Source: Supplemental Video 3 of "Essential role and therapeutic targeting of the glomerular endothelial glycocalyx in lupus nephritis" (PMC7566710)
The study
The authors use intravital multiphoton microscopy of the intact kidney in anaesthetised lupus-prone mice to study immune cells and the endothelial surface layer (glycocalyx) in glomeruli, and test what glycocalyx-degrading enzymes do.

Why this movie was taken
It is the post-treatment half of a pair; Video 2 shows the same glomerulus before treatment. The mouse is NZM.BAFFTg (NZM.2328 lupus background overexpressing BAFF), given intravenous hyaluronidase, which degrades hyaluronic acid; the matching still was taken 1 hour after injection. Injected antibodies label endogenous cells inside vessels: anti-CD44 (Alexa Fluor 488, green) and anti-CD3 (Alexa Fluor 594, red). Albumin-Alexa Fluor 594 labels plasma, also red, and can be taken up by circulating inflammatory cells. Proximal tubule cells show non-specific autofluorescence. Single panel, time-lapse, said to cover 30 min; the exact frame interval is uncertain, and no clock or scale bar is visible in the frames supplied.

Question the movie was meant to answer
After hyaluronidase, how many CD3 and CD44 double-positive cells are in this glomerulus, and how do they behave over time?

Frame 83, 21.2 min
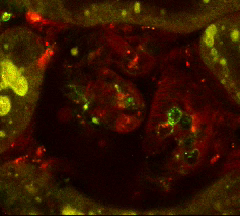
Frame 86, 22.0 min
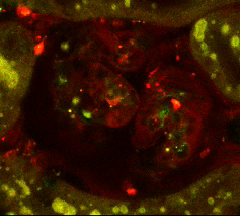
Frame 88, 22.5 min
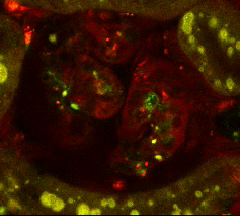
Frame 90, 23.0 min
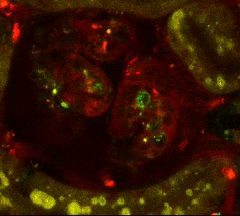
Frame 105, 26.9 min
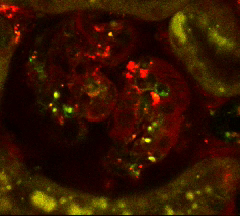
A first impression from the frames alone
The CD3- or albumin-rich cluster seems to grow on one stretch of wall before the depth jump, like an aggregate. In the frames, this wall is nearly bare from 17.8 to about 20.7 min, carries several small bodies by 21.7-22.0 min, and holds a larger merged clump at 24.8-26.9 min, before the depth jump at 27.2-27.4 min. The bodies are small, lobed and have no clear CD44 rims, so they do not look like whole CD44-positive T cells. Inference: they could be platelets or a platelet-leukocyte aggregate, fragments shed by the cell that left, or phagocyte pieces carrying albumin. Established knowledge: the glycocalyx shields endothelial adhesion molecules, so degrading it can expose wall to new adhesion. The enzyme could then reduce CD44-dependent holding while favouring another kind. Tilting of the tuft remains a real alternative.

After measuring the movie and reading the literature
Red cluster on wall: arrival unproven, growth is depth
In one lupus mouse glomerulus imaged after hyaluronidase, a group of small red bodies comes into view on a capillary wall that a retained cell had just left; whether they arrived or were tilted into view is about even, their apparent growth follows imaging depth, and nothing links them to a clot or to the enzyme.

The decisive tests are missing: no z-stack over time, no platelet or myeloid label, and no vehicle time-lapse. The depth test I could run at the wall came out largely against a clean arrival.

What is seen, once, in one glomerulus: a cell long held on the upper wall of the wide loop is present at frame 69 and gone at frame 70. The wall then measures zero red-only pixels in 12 of 12 frames. Red bodies show at frame 82 (41 px), disappear at 83-84, and return at 85 (136 px). They flicker, 7 px at 87, 127 at 89, 31 at 91, 171 at 93. Fading and returning within one or two frames, together with a lasting crescent-shaped body, means the section is moving through them.

Did they arrive? With two interior landmarks in plane, 18 of 18 frames from 82 onward carry several bodies, and 14 of 14 before 70 carry essentially one blob, the held cell. That favours arrival. But the held cell filled that wall in most of the 14. A ring of tissue around the wall places the bare frames with late frames 88-92, where the cluster is itself small, 31-64 px; this includes frame 72, which interior landmarks had called deep. The tuft also slid about 13 by 27 px during frames 85-91. I therefore leave arrival at about even.

Did they grow? From 93 to 105 area follows depth of the neighbouring lobe (+0.70) and not time (-0.13). The crescent as ruler leaves a weak time trend (+0.38). After 107 area falls as the crescent leaves focus. Growth is not supported.

What are they? Untested. They outshine plasma and ring a weakly green centre beside dark round cells. The authors say circulating inflammatory cells take up albumin. Microthrombi in this laboratory's imaging are dark, which speaks against, without excluding, platelets. Leukocytes carrying albumin fit best.

Did the enzyme do it? Untested. Red signal of at least 60 px already occurs on about this wall in 19 of 150 frames before enzyme, although not depth-matched. In labelled, controlled work on non-lupus mice, hyaluronidase left monocyte and neutrophil retention in glomeruli unchanged.

Figures 4 and 7, Supplementary Figures 4 and 5, and the text passages read do not report the cluster. Verdict: real red bodies, timing confounded by depth and tilt, aggregate growth not supported, low interest.

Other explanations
1. Real arrival of leukocytes or leukocyte material, 0.5 versus depth/tilt alone 0.5; evidence above.
2. Platelet or platelet-leukocyte aggregate, about 0.1. For: small lobed bodies; CD41+ aggregates in MRL/lpr lupus kidneys. Against: in this laboratory's imaging, laser-induced glomerular microthrombi are dark and exclude albumin; these bodies are brighter than plasma. That comparison is one injury model, and platelets could carry dye here, so not excluded.
3. Fragments of the departed cell, about 0.05-0.1. For: same wall. Against: 12 frames at 0 px in between (but those were shallow sections, so this is weak); lower green/red ratio (0.12 vs 0.165, ranges meeting at 0.14).
4. Enzyme exposing wall to new adhesion, <0.05. Untested; no vehicle; red bodies already on this wall before enzyme; hyaluronidase left monocyte and neutrophil number and dwell unchanged in non-lupus mouse glomeruli.

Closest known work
Nearest: PMC10909409 (opened, passages): intravital imaging of mouse glomeruli after hyaluronidase with labelled monocytes (dwell about 17 min) and neutrophils (about 3.5 min), unchanged by enzyme. Same organ, enzyme and time scale; differs in non-lupus mice, labels and saline controls. Left as new: only an unlabelled, single, depth-confounded event in a lupus mouse.
PMC8548465 (opened, passages): same laboratory; glomerular microthrombi dark against red albumin.
PMC8765042 (opened, passages): Alport mice; microthrombi and albumin-excluding cells on glomerular walls; hyaluronidase treatment.
PMC6120987 (opened, passages): CD41+ aggregates in MRL/lpr kidneys, fixed tissue.
PMC9785437 (opened, passages): hyaluronidase plus heparinase favours light/dye-induced retinal thrombi.
PMC5821889 (abstract only): CD4 T cells and monocytes patrol glomerular capillaries.

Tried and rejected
- Raw area against time (rho 0.69, frames 66-105): confounded by crescent (0.77).
- My earlier claim that frame 72 is a depth-matched empty wall: withdrawn; wall-adjacent match puts it with shallow frames 88-92.
- Shallow-frame comparison (0-4 px in 13 frames of 70-84 versus 7-136 px in 6 frames of 85-92; nominal p = 0.0001): frames not independent and tuft slid between groups.
- Top-lobe area as depth ruler: its own cells may turn over, and the crescent ruler leaves some time trend.
- Tubule autofluorescence as depth ruler: flat over 85-105.
- 'Absent before enzyme': rejected; Video 2 has red bodies on this wall in 19 of 150 frames.

